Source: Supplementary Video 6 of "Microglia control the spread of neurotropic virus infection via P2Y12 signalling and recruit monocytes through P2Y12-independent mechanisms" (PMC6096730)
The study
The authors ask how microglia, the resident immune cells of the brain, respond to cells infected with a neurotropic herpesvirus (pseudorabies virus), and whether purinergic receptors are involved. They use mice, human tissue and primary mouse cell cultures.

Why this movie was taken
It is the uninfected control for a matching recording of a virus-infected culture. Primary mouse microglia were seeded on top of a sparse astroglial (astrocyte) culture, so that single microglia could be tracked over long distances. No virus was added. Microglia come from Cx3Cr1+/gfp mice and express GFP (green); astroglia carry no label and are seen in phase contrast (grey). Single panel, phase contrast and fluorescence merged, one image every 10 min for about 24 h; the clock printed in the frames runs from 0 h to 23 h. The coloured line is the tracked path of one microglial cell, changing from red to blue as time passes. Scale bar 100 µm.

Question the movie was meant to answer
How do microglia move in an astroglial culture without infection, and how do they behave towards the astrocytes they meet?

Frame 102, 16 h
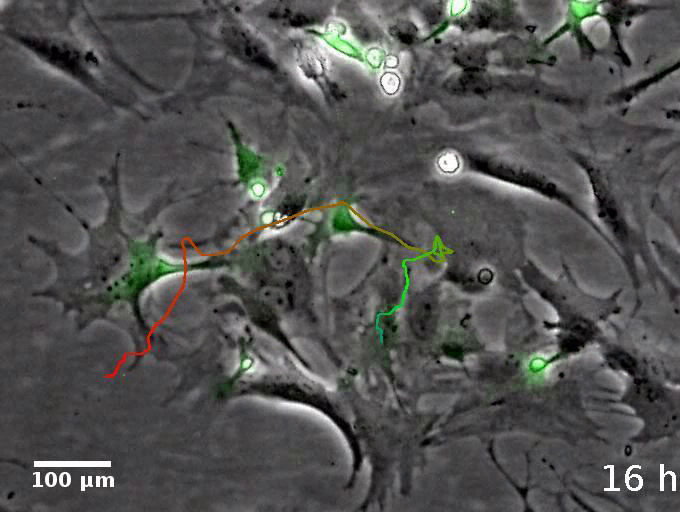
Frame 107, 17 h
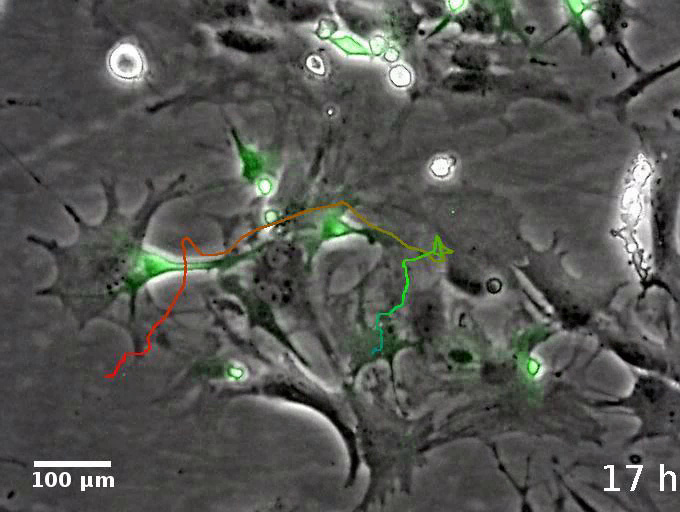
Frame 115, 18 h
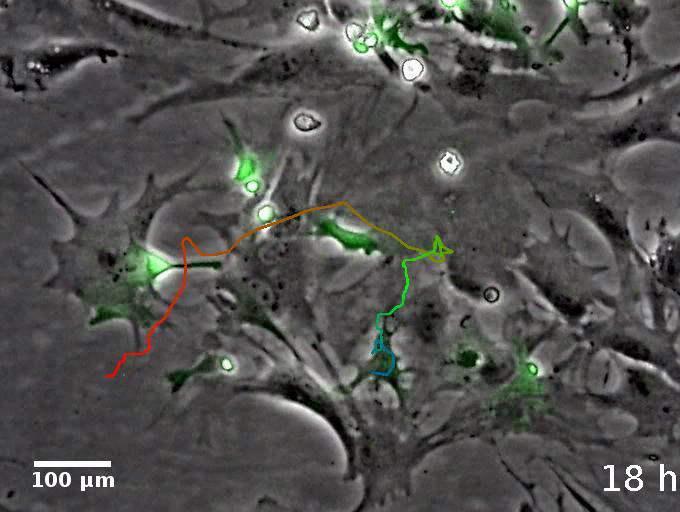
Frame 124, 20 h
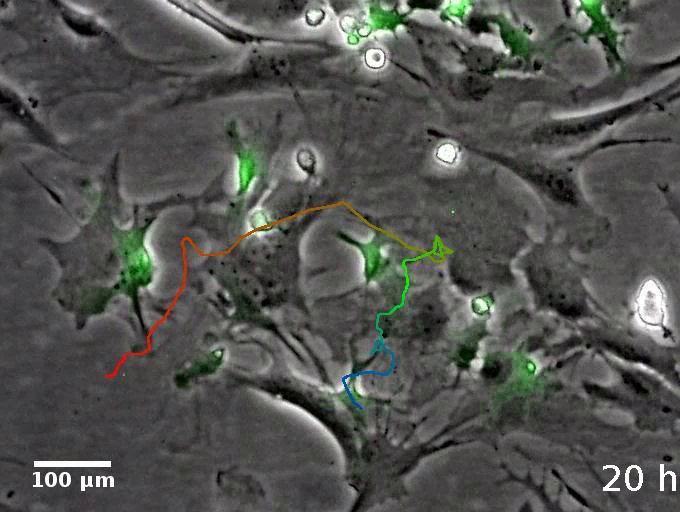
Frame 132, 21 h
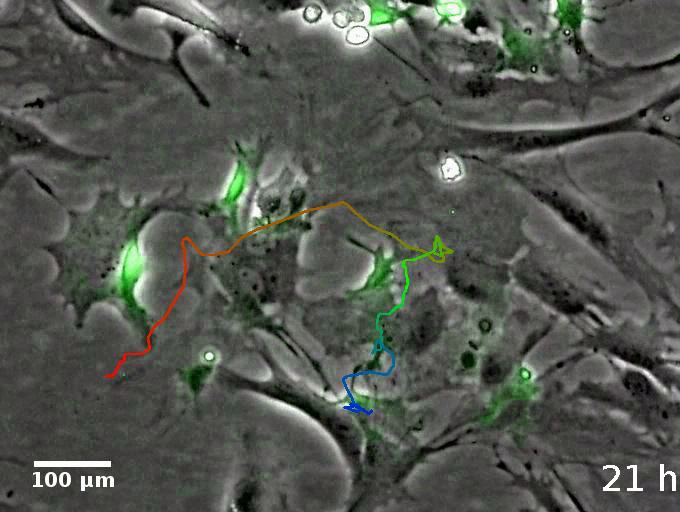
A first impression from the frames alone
A compact, unlabelled remnant travels toward a microglia-flanked degenerating cell, and that site then swells and collapses. The astrocyte that shrank beside the upper microglion leaves a small, bright, GFP-negative body. The notes record only its last ~50 µm. Across the sheets it moves down almost steadily from about frame 106 to 130, roughly 150 µm in about 4 h, changing between round and teardrop shapes. It arrives beside the granular cell, where two GFP-positive cells sit. The site then domes into a vesicular mass (about 130-134) and flattens to a granular strip (138-143). A nearby bright sphere moves far less, so field drift does not explain the path. A dead remnant should not migrate, so it may be a living unlabelled cell, a body carried on astroglial surface flow, or cargo drawn by a microglial process too thin to see. Fusion with or clearance of the mass is a guess.

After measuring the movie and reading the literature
Dead cell remnant rides across a flat cell
In one uninfected glial culture, the rounded remnant of a collapsed cell slid about 0.18 mm in some three hours across a very flat unlabelled cell to a spot where a scrap of debris had ended up twelve hours before, while part of the flat cell's surface moved inward at a similar speed.

The observation holds for one remnant in one movie. At frames 101-104 an elongated unlabelled cell beside the upper microglion collapses into a compact body, which can be followed in every frame to 128. It travels 180 µm net between frames 107 and 127, at 7.2 µm per 10 min after a faster start. Field drift is at most about 4 pixels. It carries almost no GFP on the way. It then loses its halo, lies beside the older granular mass as a second dark lobe, and the two become a granular strip.

The cause is not tested: no dye, inhibitor or focal stack exists here. The reader's own refuting test was whether the layer beneath moves alike. In part it does. During the ride, 7 of 9 grid patches in the flat fan beside the path move towards the site, or 4 of 6 without the column nearest the body. Against random frame pairs, 2 of 5 fan patches are clearly inward, 1 is marginal, 1 is sideways and 1 is still; 0 of 2 outside move. The signal is lost at a three-frame shift. Twelve hours earlier an inert scrap travelled 138 µm from another starting point to within about 12 µm of the same site, but 0 of 4 patches showed inward flow then. The best reading, at 0.65, is that a large flat cell, probably an astrocyte, carried the remnant. A crawling living cell remains possible at 0.2.

Of four free objects followed, two end at the site; a sphere stays put in a zone with little motion, and a tiny dot moves only obliquely.

Two further parts of the story are weaker. The granular mass had already domed and flattened at frames 82-104, so arrival alone does not explain swelling. And a green tongue reaches towards the body only at frames 118 and 122, when it pauses, so microglial pulling has little support. GFP covers part of the site at 130-136, but also did so at 108-112.

The source paper does not report this; its Fig. 3b control row appears to show the body at 20 h, unmarked. None of four other movies viewed repeats the ride, though flattened microglia hold infected bodies in Videos 10 and 11.

Astrocytes gathering corpses in culture is published (PMC3312890), and cargo moving with surface flow is classical (PMC5299216). What is left as new is one measured example in an uninfected control. A relay to microglia is only a possibility.

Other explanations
(a) Living unlabelled cell crawling to the site, about 0.2. For: shape changes round to teardrop, edge beads at 125-127, flattening on arrival, start faster than the flow. Against: no leading process before about 120; an inert scrap reached the same place. No viability test possible.
(b) Cargo drawn by a microglial process, about 0.1. For: the flanking microglion puts a green tongue towards the body at frames 118 and 122. Against: the body had already made over half its path and pauses then; no GFP link seen earlier; processes below detection cannot be excluded.
(c) The carrier is a GFP-low flattened phagocyte and not an astrocyte, about 0.2 (overlaps the main explanation). For: flattened microglia hold round bodies in Videos 10 and 11. Against: microglia here should be GFP-positive and the fan is wider by eye. Astroglia carry no label, so this is untested.
(d) Drift, splice or tracking swap, <0.02.
(e) The arrival triggers the swelling, about 0.15: the site had domed before without it, and much of the late mass is the second body flattening.
(f) Microglial uptake on arrival, about 0.3: GFP covers part of the site at 130-136, but also crossed it at 108-112, and overlap in one focal plane is not engulfment.

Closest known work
Nearest: PMC3312890 (opened), Engulfing Astrocytes, PLoS One 2012: in time-lapse, astrocyte processes adhere to dead cells and gather corpses close to the cell body, then engulf whole dead cells. Same: corpse gathering by cultured astrocytes. Differs: scratch-injured culture from cortical stem cells, no added GFP microglia; matching to surface motion not in the passages read. Left as new: one measured ride with similar surface speed beside it, at a site flanked by microglia.
PMC5299216 (opened): a bead on the fibroblast lamellipodium moves towards the nucleus at the speed of actin flow, about 46 nm/s (28 µm per 10 min), slowing in the lamellum. Same: cargo moving with flow. Differs: micron bead, other cell, about four times faster.
PMC6096730 (source, opened): microglia phagocytose infected bodies; no control debris.
PMC7667883, PMC9592609, PMC8173980 (not opened, abstract openings only): astrocytic clearance of microglial debris, and astrocyte-microglia crosstalk in aggregate degradation.

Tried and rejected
Flow analysis without background subtraction returned zero almost everywhere because the static pattern dominates. Radial kymographs were too noisy to show flow away from the body. Automatic body, fragment and dot trackers lost their targets and were replaced by hand-seeded centring. Dropped in revision: that the tiny dot supports the site as target; that Videos 10 and 11 are repeats; that the sphere proves attachment is needed; that the re-tested flow patches are independent. No search found a paper on astroglial surface flow delivering corpses to microglia, but the searches cover titles and abstracts only.

